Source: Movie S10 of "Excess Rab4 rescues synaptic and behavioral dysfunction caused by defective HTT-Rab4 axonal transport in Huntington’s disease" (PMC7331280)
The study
The authors use living Drosophila larvae, mouse brain extracts and human neurons to ask which vesicles the Huntington's disease protein huntingtin (HTT) travels on in axons, focusing on vesicles carrying the small GTPase Rab4, and which other proteins share those vesicles.

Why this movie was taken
It is one of a set of two-colour movies in which Rab4 or HTT is filmed together with a candidate vesicle protein. Here a third-instar larva expresses Rab4-mRFP (red) and YFP-Rab3 (green; Rab3 is a synaptic vesicle Rab) in its neurons; no disease-causing HTT is expressed. The larva was dissected and imaged live straight away, in axons of the segmental nerves in the middle of the body. Red and green were recorded simultaneously through a beam splitter on a widefield fluorescence microscope and are shown merged in one panel; overlap would look yellow. 150 frames at 500 ms exposure, about 75 s. The length of the white scale bar is not stated, and the cell body and synapse ends are not labelled.

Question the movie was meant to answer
How do the Rab4 and Rab3 puncta move in the axons, and do they travel together or separately?

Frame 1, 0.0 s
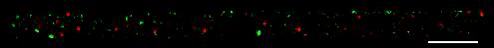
The segmental nerve of the larva is a bundle of axons, in which kinesins carry cargo along microtubules toward the synapses and dynein carries it back to the cell bodies. Rab GTPases help give each membrane its identity. From other work, Rab3 marks synaptic vesicles and their precursors, which are made in the cell body and delivered outward largely by kinesin-3, whereas Rab4 marks early and recycling endosomal membranes and, in axons, vesicles that can move both ways. With both Rabs tagged and no disease-causing HTT present, this movie asks whether they ride on one carrier or on separate ones in otherwise normal axons.

At this instant the axons hold Rab4 and Rab3 mostly on separate membranes. Rab3 sits on many small puncta and a few much brighter bodies, probably clustered or stalled vesicles or larger organelles, while the distinct Rab4 puncta are fewer. In the close-up, a Rab4 punctum and a bright Rab3 body lie clearly apart, and only a few faint spots hint at mixed signal. Because widefield imaging superimposes many axons, even neighbouring puncta may belong to different neurons. A single frame cannot tell moving from paused cargo; shared transport would require both labels to keep moving together.

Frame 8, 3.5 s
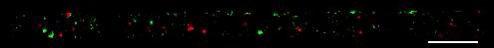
Over these few seconds the axons move Rab3 and Rab4 membranes independently. Several medium-sized Rab3 puncta creep the same way along the nerve, toward the end with the scale bar, while brighter Rab3 bodies nearby barely move, so this is not tissue drift. One Rab3 punctum pulls away from a Rab4 punctum that stays almost in place. Rab4 carriers behave variably: some are parked, one advances with the Rab3 stream, and another appears to slip past the large Rab3 body in the opposite direction.

Two parked Rab4 puncta briefly gain mixed signal at 0.5 s, then lose most of it, which fits small Rab3 vesicles passing over them, though flicker is possible, better than a stable shared carrier. The largest Rab3 body staying put supports the earlier idea of stalled material. The shared Rab3 direction is probably kinesin-driven outward transport, but the axon ends are unlabelled. The faintest specks change too much between frames to be followed.

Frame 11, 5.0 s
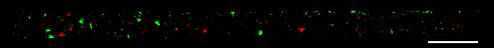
The axons keep handling Rab3 and Rab4 membranes as separate cargo. Three medium-sized Rab3 puncta advance in small, regular steps toward the scale-bar end, continuing the drift seen earlier, while the largest Rab3 body and several Rab4 puncta hold position. Parked and moving cargo side by side argues for motor-driven transport, with some membranes anchored, stalled or between runs.

Rab4 membranes again behave variably. One dim punctum near the scale-bar end moves steadily the same way as Rab3 without a lasting Rab3 partner. In mid-nerve, the Rab4 signal that had advanced with the Rab3 stream resolves at 4.5 s: one part starts back against the stream while a weaker punctum stays behind, either fission or two overlapping carriers separating. This fits membranes that can engage either kinesin or dynein, though the motors are not visible here.

At 4.0 s a weak Rab4 punctum lights up with mixed signal, and another mixed spot appears beside the large Rab3 body, but both are lost by 4.5 s. A Rab3 vesicle crossing over could explain this, as could flicker; neither spot shows sustained co-transport.

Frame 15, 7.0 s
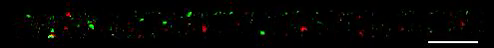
One Rab4 carrier now makes a clear, steady run away from the scale-bar end, against the Rab3 stream. It steps about the same distance each frame from 5.0 s, and at 7.0 s it reaches a nearly stationary Rab3 body, where the signals mix. Two membranes that arrive separately are meeting or passing, perhaps in neighbouring axons; a shared carrier would need them to leave together. The smooth run suggests continuous pulling by a motor, dynein if the Rab3 stream is indeed outward.

Several Rab3 puncta keep advancing toward the scale-bar end, though one slows and stops around 6.5 s, a typical pause. Two others, one briefly mixed at 5.0 s, seem to converge and form a bright body by 7.0 s; whether they join or only overlap is unclear, because their signal fades at 6.5 s.

The largest Rab3 body, earlier called stalled, actually creeps slowly toward the scale-bar end, while a nearby Rab4 punctum stays parked, arguing against tissue drift.

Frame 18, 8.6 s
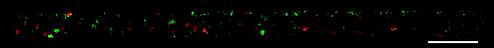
The meeting seen at 7.0 s resolves as a crossing. The Rab4 carrier that had reached the nearly stationary Rab3 body keeps going away from the scale-bar end, and by 8.6 s the two lie apart with little mixed signal, so they were passing rather than sharing a carrier. Just beside them, a Rab3 punctum steps the other way, toward the scale-bar end, as do two weaker Rab3 puncta farther along.

Other Rab4 membranes also run against the Rab3 stream, including one near the scale bar. An elongated Rab4 signal in mid-nerve resolves into two puncta: one stays and the other moves off against the stream. This could be fission, or two overlapping carriers separating. Such runs probably reflect dynein if Rab3 is heading outward.

The Rab3 body that seemed to form by convergence dims, brightens and breaks up within single frames, so a merger is not supported. The largest Rab3 body holds still, with only a brief mixed edge at 7.6 s, suggesting that its earlier creep has paused.

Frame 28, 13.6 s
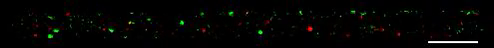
The axons still carry Rab3 and Rab4 membranes separately, but many are now slow or parked. A mid-nerve Rab3 punctum advances toward the scale-bar end in an uneven way: it moves until about 10 s, nearly stalls until 12 s, then resumes without a lasting Rab4 partner. The neighbouring Rab4 signal flashes mixed at 10.1 s and is then lost there, so the Rab3 punctum does not carry it along. Pauses like this fit a motor detaching, competing with opposing motors or meeting an obstacle.

The brightest Rab4 body also creeps toward the scale-bar end, whereas the largest Rab3 body slips slightly backward and then stops. Opposite movements rule out shared tissue drift, and show that this Rab3 body is weakly mobile in either direction rather than steadily advancing.

The paired Rab3 bodies at the far end stay parked; a Rab4 punctum appears to touch one at 10.1 s and lies beyond it by 11.1 s, probably another crossing against the Rab3 stream.

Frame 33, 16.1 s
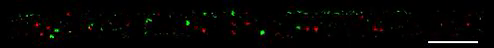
The axons keep Rab3 and Rab4 on separate membranes, and slow creep toward the scale-bar end is not confined to Rab3. The mid-nerve Rab3 punctum, which had resumed after its stall, keeps advancing in small steps through 16.1 s. The brightest Rab4 body creeps the same way over a similar distance, with no Rab3 partner. Both Rabs can therefore move in the same direction on different carriers, probably pulled by kinesin if that way is outward. From 14.6 s a second Rab4 punctum trails the bright body and the gap widens; this could be fission or an overlapping carrier being left behind.

Other Rab4 puncta stay anchored, but one dim punctum probably passes the largest Rab3 body against the stream. That body edges forward, then stops. The paired Rab3 bodies, earlier called parked, jiggle: one creeps forward while the other advances and slips back, as expected if opposing motors or a loose tether hold it. A mixed flash on a Rab4 punctum at 14.1 s is gone by 14.6 s, so it does not show co-transport.

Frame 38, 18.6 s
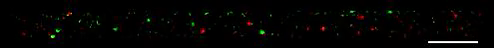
The axons now move a Rab4 body faster than its Rab3 neighbours, without Rab3 on it. The brightest Rab4 body, which had been creeping, lengthens its steps toward the scale-bar end after 17.6 s, while the Rab4 punctum behind it stays nearly still and the gap roughly doubles. The two are therefore separate carriers by now. The speed-up could mean that more motors engage or a tether gives way. Another mid-nerve Rab4 punctum moves the same way from about 17.1 s.

The mid-nerve Rab3 punctum continues its own small steps, and the paired Rab3 bodies creep forward slightly. The largest Rab3 body stays put, so the nerve is not simply drifting.

Farther along, two Rab4 puncta draw together until only one is distinct, perhaps by overlap rather than fusion. An otherwise parked Rab4 punctum near the far end turns mixed only at 18.6 s, too briefly to show co-transport. Several Rab4 puncta around the paired Rab3 bodies fade, so their movement cannot be judged.

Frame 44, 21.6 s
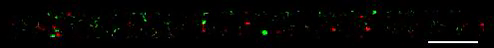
The axons now show that Rab3 membranes can also travel against the main stream. A bright Rab3 punctum near the scale bar moves away from that end, in even steps until 20.1 s and shorter ones after, as it nears a parked Rab4 punctum but stays distinct from it. If outward is toward the scale bar, this is probably dynein returning a Rab3 membrane, so the backward runs noted earlier are not special to Rab4.

The mid-nerve Rab3 punctum keeps advancing and draws level with a stationary Rab4 punctum by 21.6 s; they lie side by side without mixing, as expected on separate tracks or in neighbouring axons. The leading Rab4 body continues toward the scale-bar end alone, while the other mid-nerve Rab4 punctum stalls and then slips back, perhaps from opposing motors. The largest Rab3 body edges forward after 20.6 s. Rab4 signal gathers against the paired Rab3 bodies but remains distinct, and the mixed flash at 18.6 s is gone by 19.1 s.

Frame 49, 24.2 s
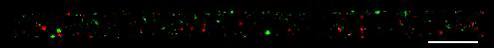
The axons show most plainly here that Rab3 and Rab4 ride separate carriers. The mid-nerve Rab3 punctum, last seen level with a stationary Rab4 punctum, steps past it toward the scale-bar end, slows around 23.5 s and moves on, leaving the Rab4 punctum behind. This was a passing, and the Rab3 membrane did not pick up Rab4.

Rab4 membranes move both ways. The mid-nerve punctum that had stalled and slipped back now runs evenly against the stream, so its reversal lasted, probably as dynein took over from kinesin if outward is toward the scale bar. Meanwhile another Rab4 body farther along advances steadily. At the paired Rab3 bodies, one Rab4 punctum appears to leave against the stream, then halts after 22.7 s, while both Rab3 bodies stay.

The bright Rab3 punctum near the scale bar stops its backward run and edges the other way, so that run was not sustained. Mixed flashes at 22.7 s vanish by 23.2 s.

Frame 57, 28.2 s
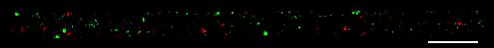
The axons run Rab3 and Rab4 backward on separate membranes. The bright Rab3 punctum near the scale bar, whose backward run seemed to have ended, travels on against the stream and passes a parked Rab4 punctum; the earlier halt was therefore only a pause, and dynein probably re-engaged if outward is toward the scale bar. The mid-nerve Rab4 punctum lengthens its own backward steps after about 25 s and covers about a third of a scale-bar length, closing on the advancing Rab3 punctum, which has stalled ahead of it. A fresh Rab3 body enters at the far end at 27.7 s.

The paired Rab3 bodies, mostly parked until now, creep forward together. The Rab4 carrier beside them moves faster and pulls ahead until about 26.7 s, then stalls and dims, so touching did not mean sharing a carrier. A neighbouring Rab4 punctum stays still, excluding tissue drift.

The bright Rab4 body behind the pair stretches into two lobes, and one probably leaves against the stream: fission, or overlapping carriers separating. The largest Rab3 body slips backward after 26.7 s, still weakly mobile both ways.

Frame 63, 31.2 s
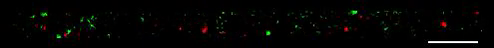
The axons keep running Rab3 and Rab4 carriers past each other in opposite directions. The Rab3 body that entered at the far end advances steadily toward the scale bar, without a Rab4 partner. It stretches at 29.7 s and is compact again by 30.2 s, as a pliable or multi-part membrane under motor pull might, though blur could contribute.

Two Rab4 carriers run the other way, probably on dynein if outward is toward the scale bar. One, above the scale bar, moves evenly and slows at the end. The other, mid-nerve, mixes with a Rab3 punctum at 28.7 s but leaves it behind by 29.2 s, a crossing. It then stops beside the parked bright Rab4 body; they overlap by 31.2 s, which does not establish fusion.

The leader of the paired Rab3 bodies creeps onto a nearly stationary Rab4 punctum, mixes with it around 29.7–30.2 s, and has edged past it by 31.2 s. The largest Rab3 body inches forward again, while the Rab3 punctum near the scale bar is almost parked after its backward run.

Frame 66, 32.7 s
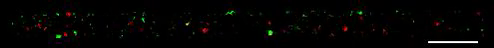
The axons now separate even the two Rab3 bodies that had crept as a pair. The leader steps steadily toward the scale-bar end and opens a clear gap, while its partner and the Rab4 punctum between them hardly move. The Rab4 crossed at about 30 s was therefore not carried along, and the Rab3 bodies were probably independent carriers, one freed while the other stays anchored or lacks net motor pull.

The Rab4 carrier above the scale bar, which had slowed, resumes its run against the stream with no Rab3 on it, dimming at the end. Dynein is the likely motor if outward is toward the scale bar. The largest Rab3 body keeps inching the opposite way, and the bright mid-nerve Rab4 body stays parked, so tissue drift cannot explain these motions. The Rab3 punctum that ran backward earlier edges forward, perhaps reversing.

Mixed spots at 31.7 and 32.7 s do not line up as one moving carrier, and the fine specks change too much to follow.

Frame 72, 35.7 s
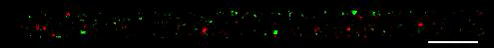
The axons resolve the former cluster of paired Rab3 bodies into three independently behaving cargoes. The leading Rab3 body keeps stepping toward the scale-bar end, while its partner stays anchored. The Rab4 punctum between them, nearly still before, now runs against the stream: it reaches the anchored Rab3 body, mixes slightly at 34.2–34.7 s, and lies beyond it by 35.7 s. This is another crossing, with dynein the likely motor if outward is toward the scale bar.

Near the scale bar, a Rab4 carrier creeps backward until 34.2 s, then takes much longer steps without Rab3, as if a tether or opposing motor let go. The largest Rab3 body meanwhile advances the other way, about an eighth of a scale-bar length, and the bright mid-nerve Rab4 body stays parked, so the nerve is not drifting.

The Rab3 body that entered at the far end slows and stretches as it reaches a parked Rab4 punctum, and mixes with it at 34.7 s. The mixing is nearly gone by 35.2 s and the Rab4 stays put, which argues against a lasting shared carrier; where the Rab3 went is unclear.

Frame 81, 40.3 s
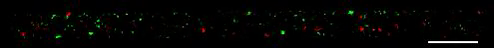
The axons keep moving the two Rabs separately, now most clearly on Rab4 carriers heading in opposite directions. Near the scale bar, the Rab4 carrier that had lengthened its backward steps runs on against the stream, without Rab3. Below it in the bundle, the brightest Rab4 body advances again, with longer steps after about 38 s, and draws level with a parked Rab4 punctum. Both runs fit Rab4 membranes that can use either kinesin or dynein.

In mid-nerve, a Rab3 punctum that had parked just ahead of the bright stationary Rab4 body starts forward at about 36 s and covers nearly half a scale-bar length with no Rab4 on it. The leading Rab3 body advances until 38.3 s, then almost stalls; Rab4 signal appears beside it at 36.2 and 39.3 s but does not stay with it. Its former partner remains anchored. The largest Rab3 body inches forward and slows.

At the far end, the Rab4 punctum that crossed the anchored Rab3 body probably continues backward; it fades around 37 s, and a Rab4 punctum is again running that way by 39 s. Mixed spots mid-nerve at 37.2 s are gone by 38.3 s, so they do not show shared transport.

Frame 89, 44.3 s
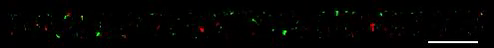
The axons now bring two Rab4 carriers head-on. The Rab4 carrier that had been running against the stream takes long steps until about 41.8 s, then slows sharply. The brightest Rab4 body moves past the parked Rab4 punctum toward the scale-bar end in small steps. By 44.3 s the two form one elongated Rab4 signal, with no clear Rab3. They arrived from opposite sides and slightly offset, so this is probably passing on neighbouring tracks or axons; fusion would require them to leave together.

Rab3 membranes move both ways meanwhile. The mid-nerve Rab3 punctum advances another third of a scale-bar length without Rab4. A Rab3 body at the place where the earlier backward-running Rab3 had parked now sets off against the stream, mostly after 42.8 s, perhaps the same membrane resuming. The largest Rab3 body barely moves, so these opposing motions are not drift.

The leading Rab3 body resumes its advance, so its near-stall was a pause; its mixed signal at 43.8 s is gone by 44.3 s. Its former partner stays anchored. Another Rab3 punctum catches a parked Rab3 punctum at 42.8 s and probably continues beyond it.

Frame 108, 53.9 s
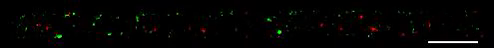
The axons now resolve the head-on meeting of two Rab4 carriers as a crossing. Their elongated signal has split by 45.8 s, and one carrier then runs against the stream, covering nearly a scale-bar length by 53.9 s with no lasting Rab3 on it. It keeps the same line along the nerve as the carrier that arrived, and the brightest Rab4 body stays behind on its own line, almost parked. Fusion is therefore unlikely, and the sustained run suggests processive pulling, by dynein if outward is toward the scale bar.

A Rab3 membrane makes an equally long backward run beside it: the Rab3 body that set off around 42.8 s goes on against the stream until about 53 s, covering most of a scale-bar length without Rab4. Two labels thus travel the same way at the same time on separate membranes.

The leading Rab3 body advances until about 45.8 s, stalls for some 5 s, then speeds up again without Rab4. Its former partner stays anchored. The largest Rab3 body slips backward after 47.3 s, while the bright mid-nerve Rab4 body holds still, which rules out drift. Near the anchored partner, a parked Rab4 punctum shows intermittent mixing at 49.3, 50.8 and 53.9 s; with neither label travelling, that is not co-transport.

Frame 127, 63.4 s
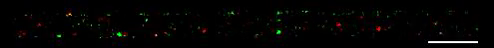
The axons now show a Rab4 membrane reversing direction. The Rab4 carrier that had run a long way against the stream parks mid-nerve until about 58.4 s, then moves back toward the scale-bar end, covering about a third of a scale-bar length by 63.4 s without Rab3. This suggests a carrier holding both motor types, with kinesin taking over from dynein if outward is toward the scale bar. Another Rab4 punctum enters at the far end and advances the same way.

The longest overlap of the movie comes just behind the largest Rab3 body: a Rab4 punctum carries Rab3 signal in most frames from 56.4 to 59.4 s while creeping backward only about a tenth of a scale-bar length. By 60.9 s Rab4 has moved well back against the stream without Rab3, so the two probably parted. The largest Rab3 body itself mixes with Rab4 at 59.9–60.4 s, and the mixing is gone by 60.9 s.

The leading Rab3 body advances until 58.4 s, then nearly stalls again; Rab4 lies just ahead of it at 63.4 s but stays distinct. Two other Rab3 puncta, parked until about 60 s, start forward, and one draws level with the largest body. The anchored partner holds still.

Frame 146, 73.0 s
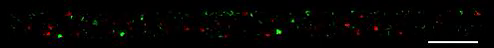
The axons keep Rab3 and Rab4 on separate carriers to the end of the filming. The Rab3 punctum that had drawn level with the largest Rab3 body passes it toward the scale-bar end, with longer steps after about 70 s and no lasting Rab4 partner, while the large body stays parked. Another Rab3 membrane probably runs against the stream until 66.4 s, then nearly parks, so Rab3 again moves both ways.

At the far end, a Rab4 carrier advances and probably slows as it nears the anchored Rab3 body, still distinct from it. The Rab4 carrier that reversed earlier advances until 64.9 s, slips back, then edges forward, as competing motors or a loose tether might cause.

The leading Rab3 body wavers around one spot and edges forward by 73.0 s; its mixing with neighbouring Rab4 at 66.4 s does not last. A parked Rab4 punctum near the anchored body keeps gaining and losing Rab3 signal, in well over half of the frames, often slightly to one side. Rab3 membranes may be stopping beside it, or other axons may overlap it; neither label travels. Across the movie, brief overlaps on moving cargo look like crossings; no sustained co-transport is evident, though faint shared vesicles could be missed.

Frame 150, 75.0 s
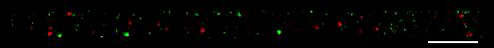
The axons end the recording as they began, with Rab4 and Rab3 moving on separate membranes. Two Rab4 carriers run against the Rab3 stream. The one above the scale bar takes longer, fairly even steps after 73.5 s and covers about a third of a scale-bar length without Rab3. The other is the carrier that had reversed and then wavered: it turns back again, stepping until 74.5 s and then halting. It has a slightly mixed edge, but no distinct Rab3 punctum travels with it. Repeated turning by one membrane fits opposing motors carried together, with dynein the likely motor here if outward is toward the scale bar.

The leading Rab3 body, which had been wavering, creeps the opposite way in shrinking steps, so its motors probably re-engaged only weakly. Its former partner, the largest Rab3 body and several Rab4 puncta stay parked, which excludes drift. Rab3 appears beside a parked Rab4 punctum at 74.5 s but remains distinct. The Rab3 punctum that had pulled away from the largest body is lost after 73.0 s.

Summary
Segmental-nerve axons move membrane cargo with kinesins and dynein, while Rab proteins give each membrane its identity. Throughout the movie the axons carried distinct Rab4 and Rab3 puncta mostly as separate cargo. Rab3 puncta moved mainly toward the scale-bar end, probably outward: the leading body travelled about 1.8 scale-bar lengths. Rab3 also ran the other way near the scale bar, at 18–28 s and again at 42–53 s, about a bar length in the second run. Rab4 carriers moved both ways: the brightest advanced at 0–30 and 35–44 s, fastest at 17–22 s, while others ran against the Rab3 stream at 5–9, 24–29, 34–42 and 46–54 s. Two Rab4 carriers met near 44 s and had separated by 45.8 s; the backward one then parked, reversed after 58 s and turned back again after 73 s.

Pausing was common. The leading Rab3 body left its anchored partner after 31 s, then alternately advanced and stalled. The largest Rab3 body crept about half a scale-bar length toward the scale bar, slipping back at times. Three Rab4 puncta stayed parked from 0 to 75 s, ruling out drift. The motors were not imaged, so their roles are inferred.

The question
Distinct Rab4 and Rab3 puncta travel separately. Both move in runs and pauses, and both can go either way, with Rab3 biased toward the scale-bar end. The best evidence is crossings: a Rab4 carrier meets a Rab3 body at 7.0 s and is clear of it by 8.6 s; a Rab3 punctum passes a stationary Rab4 punctum at 21.6–24.2 s; the leading Rab3 body leaves Rab4 behind at 29.7–32.7 s; and a Rab4 carrier passes the anchored Rab3 body at 33–36 s. Mixed signals were brief or nearly stationary: the longest lasted about 3 s, from 56.4 s, on a barely creeping Rab4 punctum, and Rab4 then probably moved off without Rab3. In a companion movie of Rab4 with the vesicle protein nSyb, by contrast, a bright carrier keeps both labels through repeated runs and reversals, so shared bright carriers would have been seen here. The movie answers clearly for bright puncta, but only partly overall: faint specks could not be tracked, axons overlap, and unlabelled ends leave outward and return directions uncertain.

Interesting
1. Axons hold Rab4 at fixed sites: three puncta stay put throughout while traffic passes, and from about 38 s Rab3 signal keeps recurring beside one of them. They could be local endosomal stations or tethered, stalled carriers. Parking is near certain; its meaning is a guess, and overlap from another axon could explain the Rab3. Photobleach them to test for exchange, and co-image other endosomal markers and microtubules.

2. The largest Rab3 body moves mostly between 28 and 40 s, then slips back. It could be a vesicle cluster or a larger organelle under competing motors. Its movement is well supported, but its identity is unknown, and overexpression may contribute. Use tagged endogenous Rab3, electron microscopy and partial loss of kinesin-3 or dynein.

3. Rab4 carriers can change state abruptly: one lengthens its backward steps at about 34 s and, if it is the carrier that left the head-on meeting, later parks and turns twice. Motor switching or tether release could explain this; other work in larval nerves also finds Rab4 vesicles running both ways, with a kinesin-3, Klp98A, promoting the outward runs (PMC13070254). Confidence is moderate, because overlapping carriers can swap identities. Label single axons sparsely, film faster, and reduce each motor in turn.

